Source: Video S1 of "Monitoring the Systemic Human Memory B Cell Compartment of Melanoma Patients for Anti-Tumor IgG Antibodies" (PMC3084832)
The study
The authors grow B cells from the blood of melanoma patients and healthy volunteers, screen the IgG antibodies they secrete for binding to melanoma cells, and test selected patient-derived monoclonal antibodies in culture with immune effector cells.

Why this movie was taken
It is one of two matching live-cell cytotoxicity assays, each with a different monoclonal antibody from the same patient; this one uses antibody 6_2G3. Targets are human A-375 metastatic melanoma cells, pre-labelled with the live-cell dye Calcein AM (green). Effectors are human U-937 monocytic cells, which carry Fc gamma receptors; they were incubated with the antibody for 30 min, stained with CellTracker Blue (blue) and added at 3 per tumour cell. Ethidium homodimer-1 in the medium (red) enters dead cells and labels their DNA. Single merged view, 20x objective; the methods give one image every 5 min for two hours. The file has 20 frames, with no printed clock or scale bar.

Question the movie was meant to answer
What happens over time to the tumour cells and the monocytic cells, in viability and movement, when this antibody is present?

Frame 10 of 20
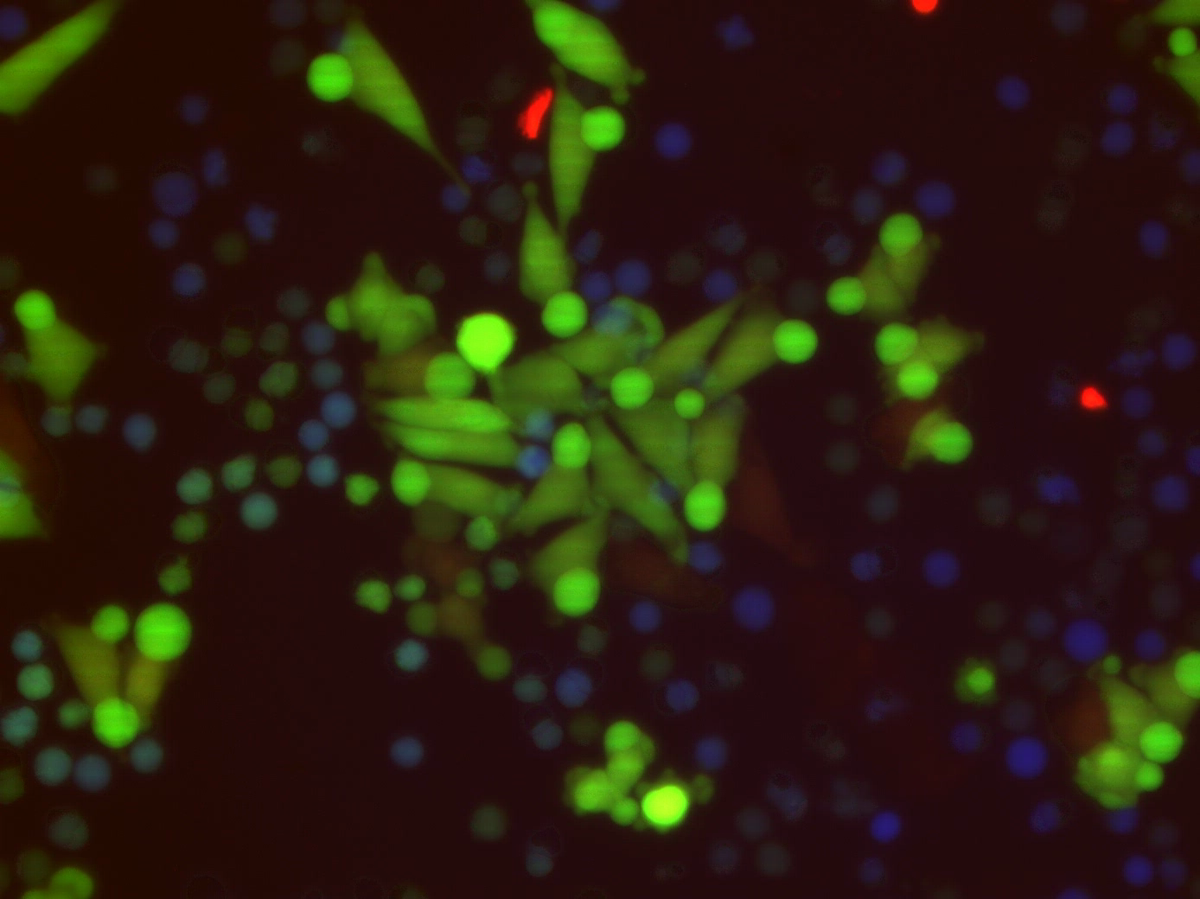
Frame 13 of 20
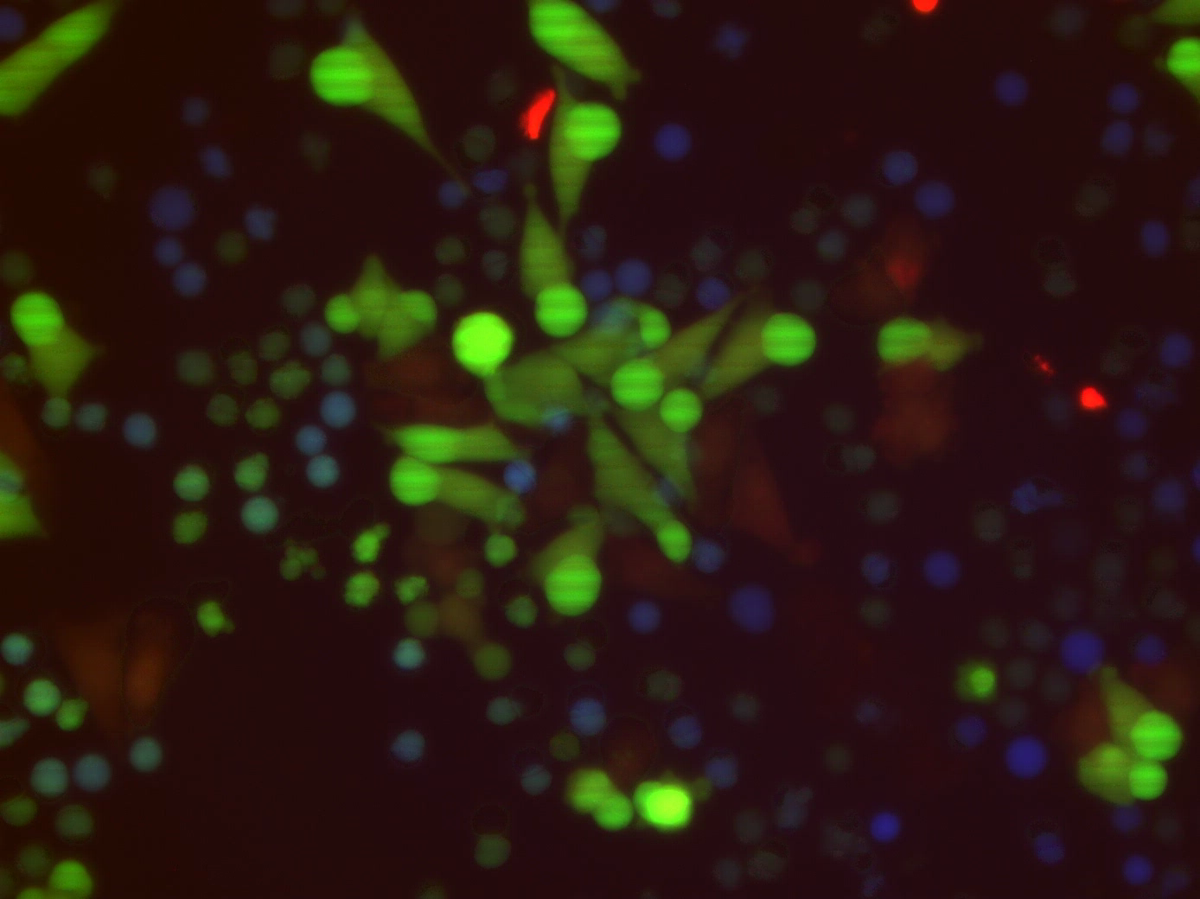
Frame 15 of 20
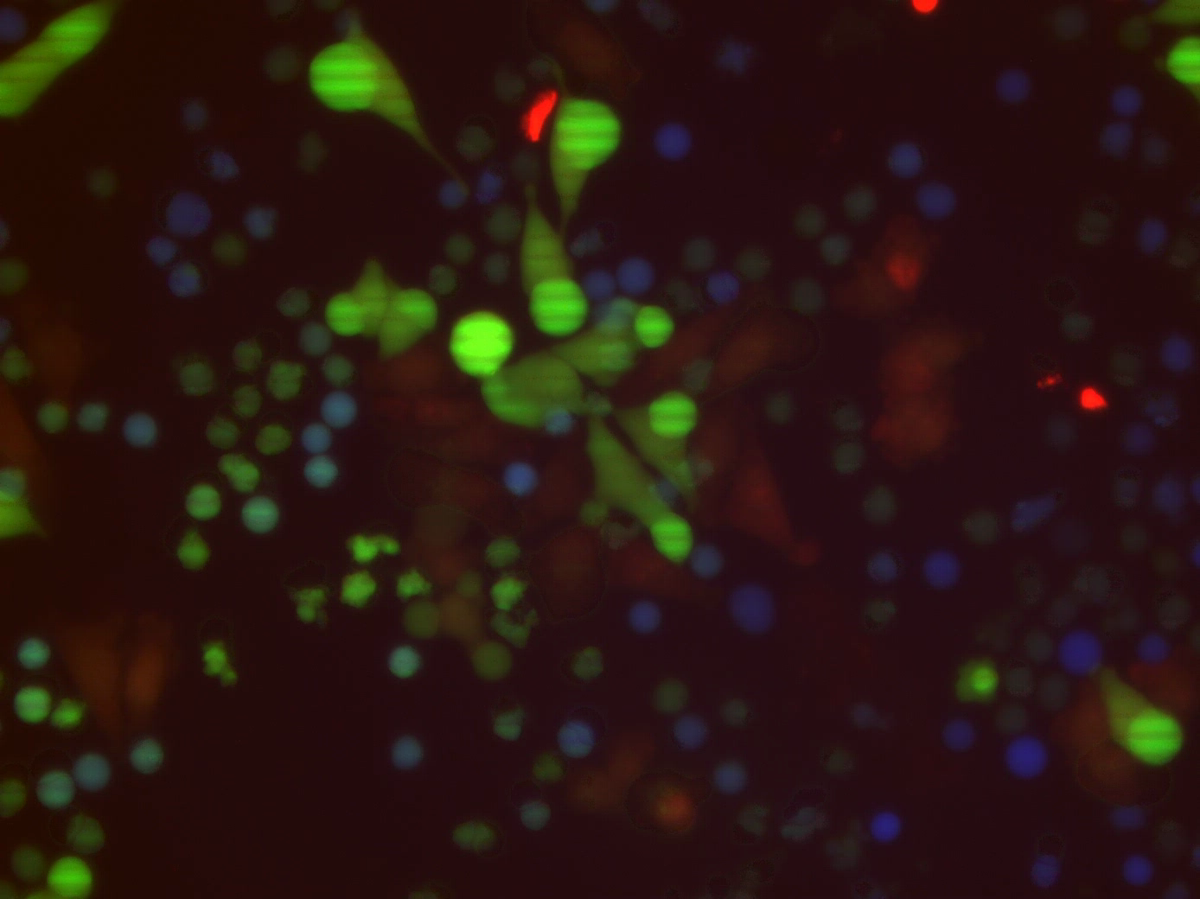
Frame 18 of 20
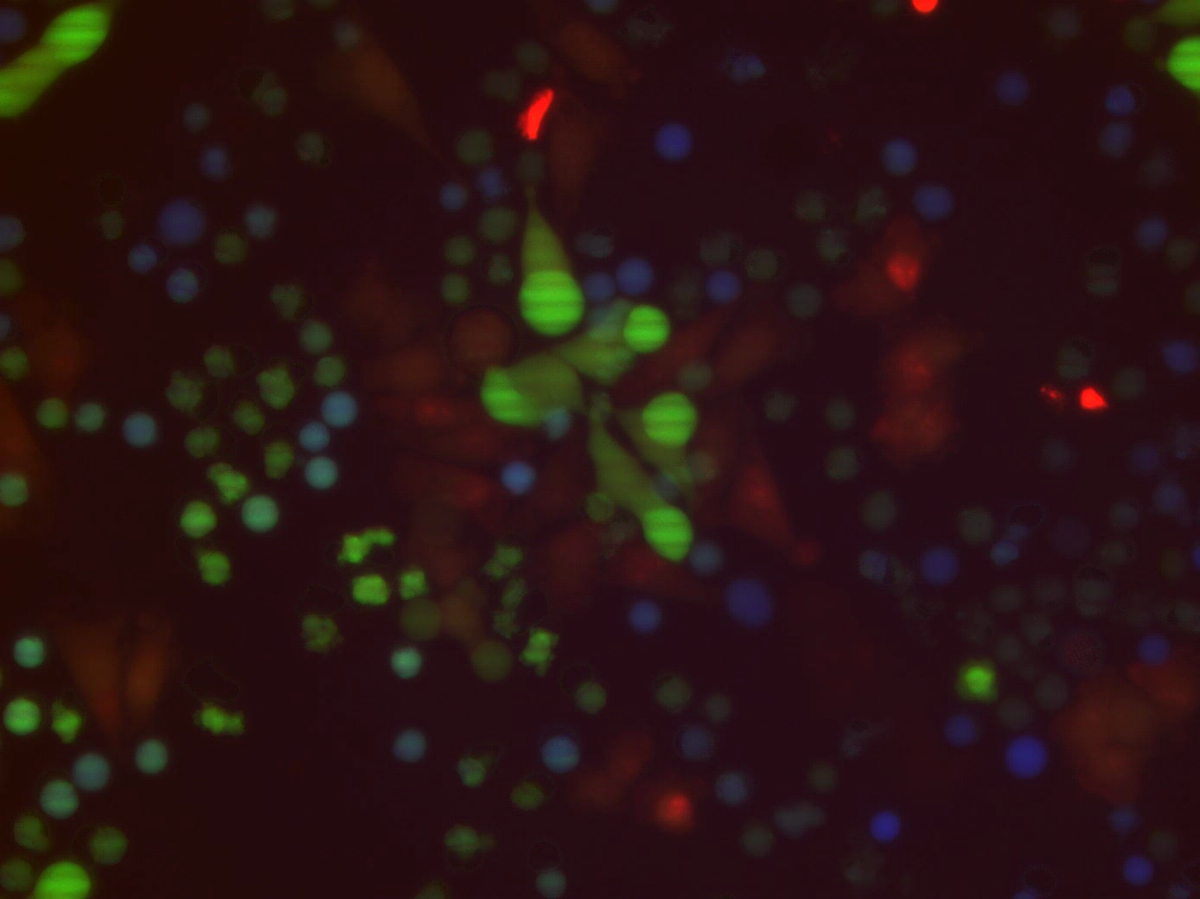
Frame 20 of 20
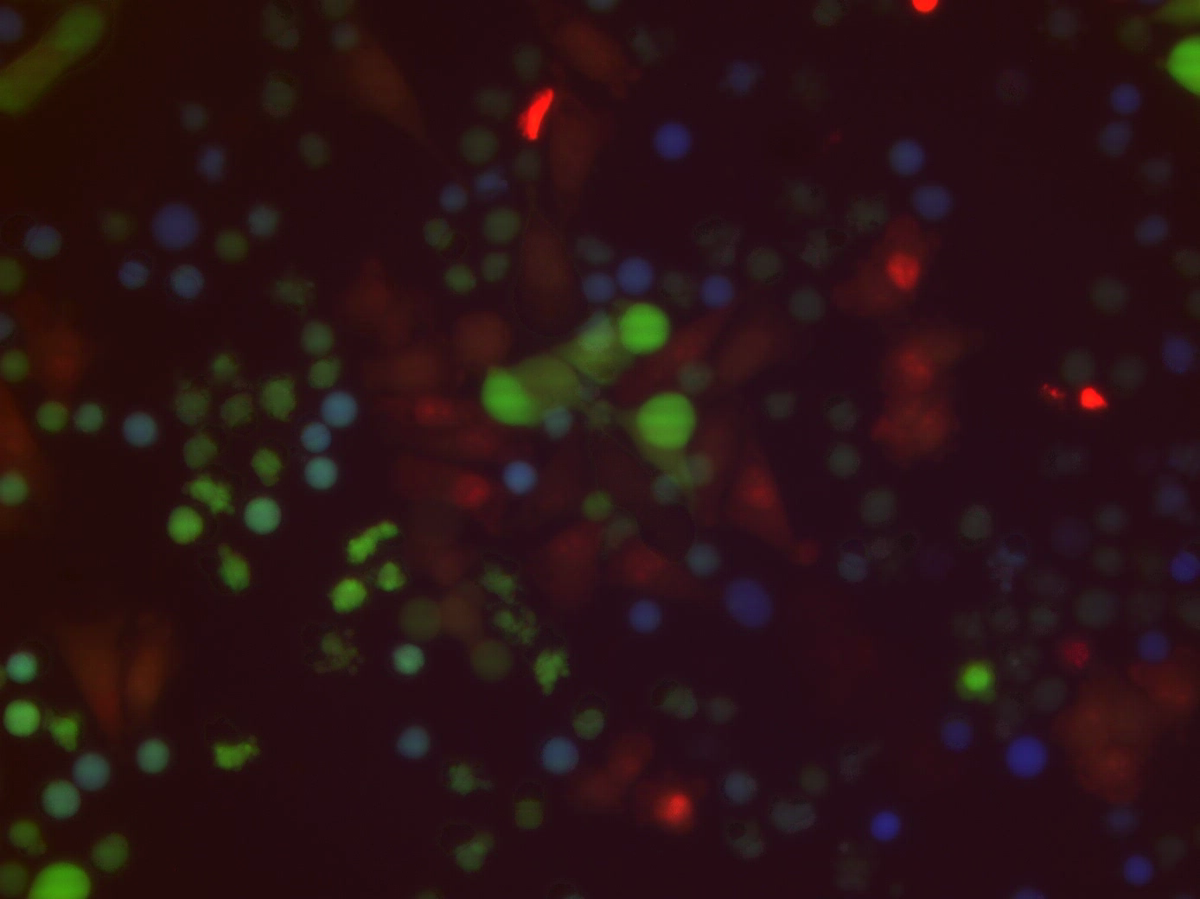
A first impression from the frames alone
Only the calcein-gaining small cells on one side become lobed, just as tumour cells begin to lyse. Seen: small cells left of the colony are already teal in early frames and gain more calcein. From about frames 10-13 several in and below this patch turn into bright clover-like clusters, while most small cells right of the colony stay round and weak in calcein. Established: lysing cells release ATP and other danger signals that can change the shape and motility of myeloid cells. Inference: lysis products may activate a receptive or stressed subset. The calcein gain precedes lysis, so the subset may have differed beforehand, for example in esterase activity, dye efflux, local calcein AM dose or light dose. Apoptotic blebbing remains possible because some of these cells later look granular.

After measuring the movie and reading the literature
Lobed immune cells occur on both sides
Immune cells on the left take up more green dye, but lobed cells were counted at similar rates on both sides (8 of 45 left and 6 of 47 right before most tumour cells burst), so the left ones mainly look special because they are brighter.

What could not be tested comes first. There is one field with this antibody and no effector-only, lysate or apoptosis-marker condition, so the cause of lobing stays open.

The first reader saw calcein-positive U-937 cells on the left become bright clovers as tumour cells began to lyse, while cells on the right stayed round, and suggested that lysis products activate a receptive subset.

Part of this is in the pixels. U-937 calcein is two to three times higher on the left at every frame tested, including frame 1, and bright lobed cells do appear left of and below the colony.

The one-sidedness was not found. In shuffled crops scaled to each cell's own brightness, 8 of 45 cells on the left and 6 of 47 on the right were lobed at frame 5, and 12 of 47 and 9 of 47 at frame 17. A left excess of up to about 20 points is not excluded. A right-hand cell can be followed as it becomes lobed and tailed.

The timing also differs. Only 2 of 55 cells were lobed at frame 2, so lobing is not constant, but it had risen to 14 of 92 by frame 5 (p=0.031); the change to 21 of 94 at frame 17 is not significant (p=0.26). Most tumour calcein is lost only from frames 9 to 10, though a lower-left fragment leaks by frame 7. In the control movie 11 of 52 cells looked lobed in frame 1, but that frame is saturated and an automated measure found only 1 of 75.

The dye gain is shared: 38 tracked cells gained about 2.5 to 3.3 times in every third. The gradient holds in cells away from tumour, and tumour calcein does not show it, so uneven illumination alone is unlikely. Residual calcein AM is my inference; green also falls with distance from tumour, so leakage or contact may add to it. Calcein is known to rise while the ester remains (PMC3622673).

The nearest known result is that about 25% of unstimulated THP-1 cells bleb (PMC11068741). The source paper tracks U-937 movement and prints frames of this movie in Figure 7, but I found no mention of shape or dye gain.

Lobed cells at frame 17 were not redder than round ones, which does not exclude early apoptosis; on the left they had less blue. The lower-left patch, 6 of 18 against 15 of 76, is inconclusive. I judge this ordinary blebbing made conspicuous by a dye gradient.

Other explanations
1) Lysis products trigger lobing in a receptive subset. For: more lobed cells later than at frame 2. Against: most of the rise is by frame 5, before the main lysis; 5 to 17 is 14/92 to 21/94, p=0.26; no significant side difference. 0.07 as main cause.
2) Apoptosis or phototoxicity, in some late cells. For: granular late forms, less blue in left lobed cells. Against: lobed cells are not redder, but ethidium marks only leaky cells, so early apoptosis is untested. 0.2.
3) Antibody or Fc receptor engagement causes lobing. Against: lobes in the control antibody movie (soft count). Untested properly; 0.1. (Rivals 2 and 3 overlap with each other and with the main reading.)
4) Source of the dye. Residual calcein AM with an uneven local dose is favoured, not shown. Cells >60 px from tumour already show the gradient: frame 1, L 9.8, R 5.5 (n=34 and 42); frame 8, 26.4 and 10.6 (n=28 and 34). Contact or leakage from tumour is not excluded: green falls independently with distance from tumour (log slope per 100 px -0.56, SE 0.09, at frame 1; -0.30, SE 0.08, at frame 8).
5) Uneven illumination: tumour calcein by bin is 114, 110, 108, 99, 120, 118 at frame 1, with no left-high trend, so unlikely alone, though tumour loading could offset it.
6) Codec artefact: dark rings are residues of earlier positions; lobes move with cells and appear in two channels. Rejected for the main movie.

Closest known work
PMC11068741 (opened at passages), the nearest: about 25% of THP-1 monocyte-like cells bleb in suspension without chemokine. Same: a minority of monocytic cells bleb, close to 15% and 22% here at frames 5 and 17. Differs: THP-1, membrane dye, no tumour or antibody. Left as new: only that U-937 cells in this killing assay do so, on both sides of one field, with a rise from frame 2 to 5.
PMC3622673 (opened at passages): calcein accumulates with time and dose when the ester is not washed out. Same: steady gain; differs: KB cells, deliberate dye.
PMC3084832 (source, opened): U-937 movement only.
PMC3022012 (abstract only): macrophage trogocytosis of antibody-coated B cells.
PMC4175751 (abstract only): stem cells gain calcein in coculture after hours, partly gap-junction dependent.
PMC5979475 (abstract only): U-937 IL-1beta response to a P2X7 agonist; nothing on lobing in the abstract.

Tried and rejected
Automated solidity twice: missed the brightest clovers, which were masked or excluded, so replaced by the shuffled visual score; it also gave 1/75 lobed in control frame 1 against 11/52 by eye. First version of this report said lobing was constant from the start: the added frame-2 score (2/55) went against that and the claim is narrowed. Drift: under 2 px per frame. Blue falls sharply between frames 1 and 2, so frame-1 blue was not compared with later. Calcein fold gain versus blue retention: rho 0.14, p=0.40. Side-by-brightness within side: no difference. Video S2 dye uptake: untestable. Matching each lobing time to the nearest rupture was not done; there are too few cells that can be followed through lobing.

